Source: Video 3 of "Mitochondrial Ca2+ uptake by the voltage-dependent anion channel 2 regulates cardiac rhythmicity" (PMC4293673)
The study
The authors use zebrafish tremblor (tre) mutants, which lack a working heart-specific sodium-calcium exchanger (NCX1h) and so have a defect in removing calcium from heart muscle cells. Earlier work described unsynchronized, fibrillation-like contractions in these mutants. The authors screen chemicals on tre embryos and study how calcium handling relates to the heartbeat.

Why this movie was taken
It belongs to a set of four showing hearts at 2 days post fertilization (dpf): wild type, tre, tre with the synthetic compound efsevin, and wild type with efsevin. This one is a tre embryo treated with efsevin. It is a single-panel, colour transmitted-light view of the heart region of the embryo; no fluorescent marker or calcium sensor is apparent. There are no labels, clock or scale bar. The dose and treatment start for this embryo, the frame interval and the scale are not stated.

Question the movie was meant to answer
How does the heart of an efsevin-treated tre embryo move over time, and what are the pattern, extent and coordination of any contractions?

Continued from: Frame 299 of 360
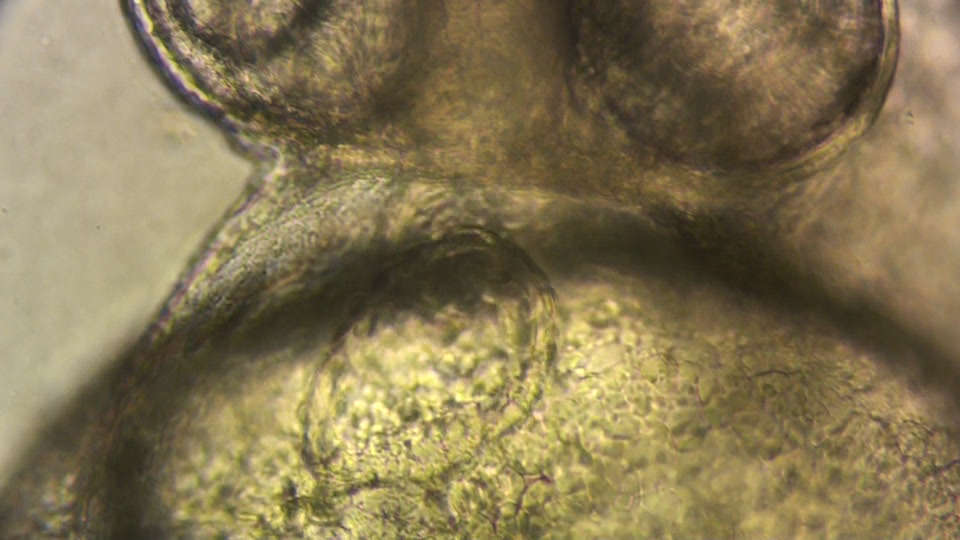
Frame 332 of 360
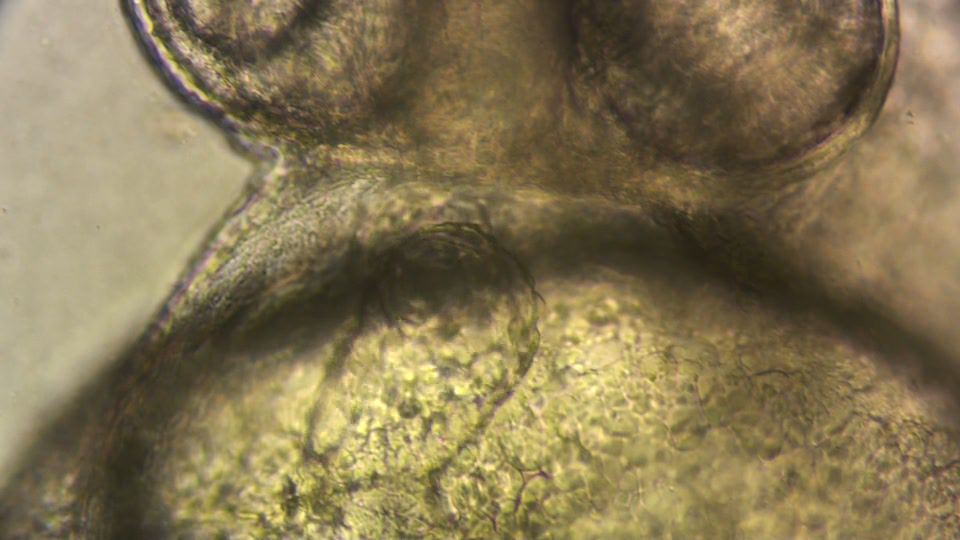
The pacemaker has triggered a sixth contraction, so the rhythm holds to the end of another full diastole. The myocytes stay relaxed and the dome keeps its full size to about frame 315, changing little by 321. By 327 the lower flank's paired contours have closed into one straighter line, and by 332 both flanks have drawn inward while the roof has barely shifted. This is the stage seen at frame 267, 65 frames earlier.

In mice, atria and sinus node without NCX1 fall silent even though the HCN pacemaker current persists (PMC3836769). A regular rhythm in a heart without NCX1h is therefore not what that model predicts. Other membrane currents, or another exchanger in the pacemaker cells, may carry the firing here; neither was measured.

The tissue headward of the roof starts to spread away by about frame 315, a few frames before the flank moves, and the rounded structure under the roof gains an edge by frames 321 to 327 and shows nested arcs at 332. The short lead fits a ventricle filling late in diastole, but wall folding remains a serious alternative for the rounded edge itself.

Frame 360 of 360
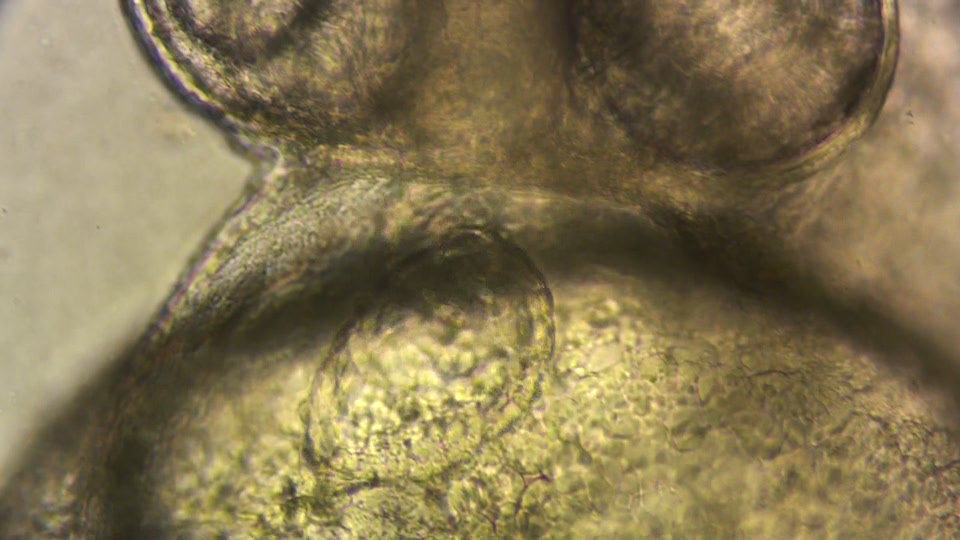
The heart completes its sixth beat, and its myocytes relax into another filling phase. The lower flank is thick and kinked at frame 337. By 341 the roof and upper flank have been tugged in and the headward tissue has jerked aside, repeating the handover toward the upper end. One smooth arc has formed by 346, and the movie ends with the chamber broad, its roof sharp and its contours paired again.

The dark spot near the roof reappears at 346, as it has after every peak. Recurrence excludes a chance clump of blood cells and favours a fixed structure, either the atrioventricular canal or puckered lining.

Over six beats, intervals shorten slightly, from about 71 to 64 or 65 frames, each squeeze involves the whole visible wall, and one brief head-end movement follows each by three to five frames. No fibrillation-like twitching appears; one weak local deflection in the third diastole did not spread. This embryo's myocytes therefore probably cycle calcium in step without NCX1h. That fits the rescue by efsevin reported for tre hearts (PMC8416314), probably through mitochondrial uptake, although this embryo alone cannot show the cause. Ventricular output remains unresolved.

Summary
The embryonic heart pumps when a pacemaker fires and excitation spreads through coupled myocytes. Each myocyte releases stored calcium, shortens, then clears the calcium to relax. In this efsevin-treated tre embryo, the visible chamber, probably the atrium, was narrowest near frames 2, 73, 142, 208, 273 and 337. The first beat was already near its peak when the movie began. Intervals shortened slightly, from about 71 to 64 or 65 frames.

Each beat with a visible onset began in the flank over the yolk (frames 61, 130, 198, 263, 327). Both flanks then drew in by roughly a third. Three to five frames after the narrowest point, the roof and the tissue headward of it were pulled briefly (frames 7, 78, 146, 212, 276, 341) as the first flank relaxed. The wall bowed out quickly, filled more slowly and stayed a broad dome until the next beat.

Two blood cells show the flow. They entered from the yolk side (frames 154 to 167), were swept back out by the fourth contraction (200 to 204), re-entered (214 to 220) and reached the head end by about frame 258.

Repeated relaxation suggests that calcium is cleared without NCX1h, probably by SERCA, the plasma-membrane calcium pump and mitochondria whose uptake efsevin may enhance. Calcium was not measured.

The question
The movie largely answers the question for one chamber. It shows rhythmic, wall-wide contractions with a repeated order and near-complete rest between them. The exception is one small local inward deflection at frames 158 to 165 that did not spread. Frames 105 and 360 show filling, frames 203 and 267 the same early contraction one beat apart, and frames 208 to 213 the squeeze and its handover.

In the untreated tre clip, segments of a narrow chamber fold at a repeating interval of about 30 frames while the small second chamber keeps its shape. A regular interval alone therefore does not mark rescue; involvement of the whole wall, with a long quiet diastole, does. The wild-type clip beats about every 18 frames, so if the frame intervals are equal, this heart is nearly four times slower; they are not stated.

Ventricular output and true heart rate remain unresolved. The pattern fits efsevin restoring coordination, but single embryos cannot prove that efsevin caused it.

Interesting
1. Tissue headward of the roof, where the ventricle should lie, spreads slowly before each squeeze and snaps back just after it, once per beat. A ventricle filling, then contracting after the atrium, would explain this; passive swinging could too. Timing is certain, identity is not. A dark spot near the roof follows every peak (for example frames 217 and 346) and may be the canal. Light-sheet imaging with myocardial and endocardial reporters would separate these.

2. One contraction pushed blood cells back out of the inflow, yet the next filling carried them farther toward the head. The chamber may pump inefficiently because no competent valve guards its inflow. The movement is clear, but only two cells were followed. Blood-cell reporters would measure how much flows backward, and whether wild-type hearts do the same.

3. The interval varies by only about 10% although NCX1h is missing. In mice, atrial loss of NCX1 silences the sinus node even with HCN current intact (PMC3836769). Another exchanger or other membrane currents may drive firing here. Regularity is well supported over six beats; the mechanism is speculative. HCN blockers, exchanger knockdown and longer recordings of treated and untreated tre hearts would test it.

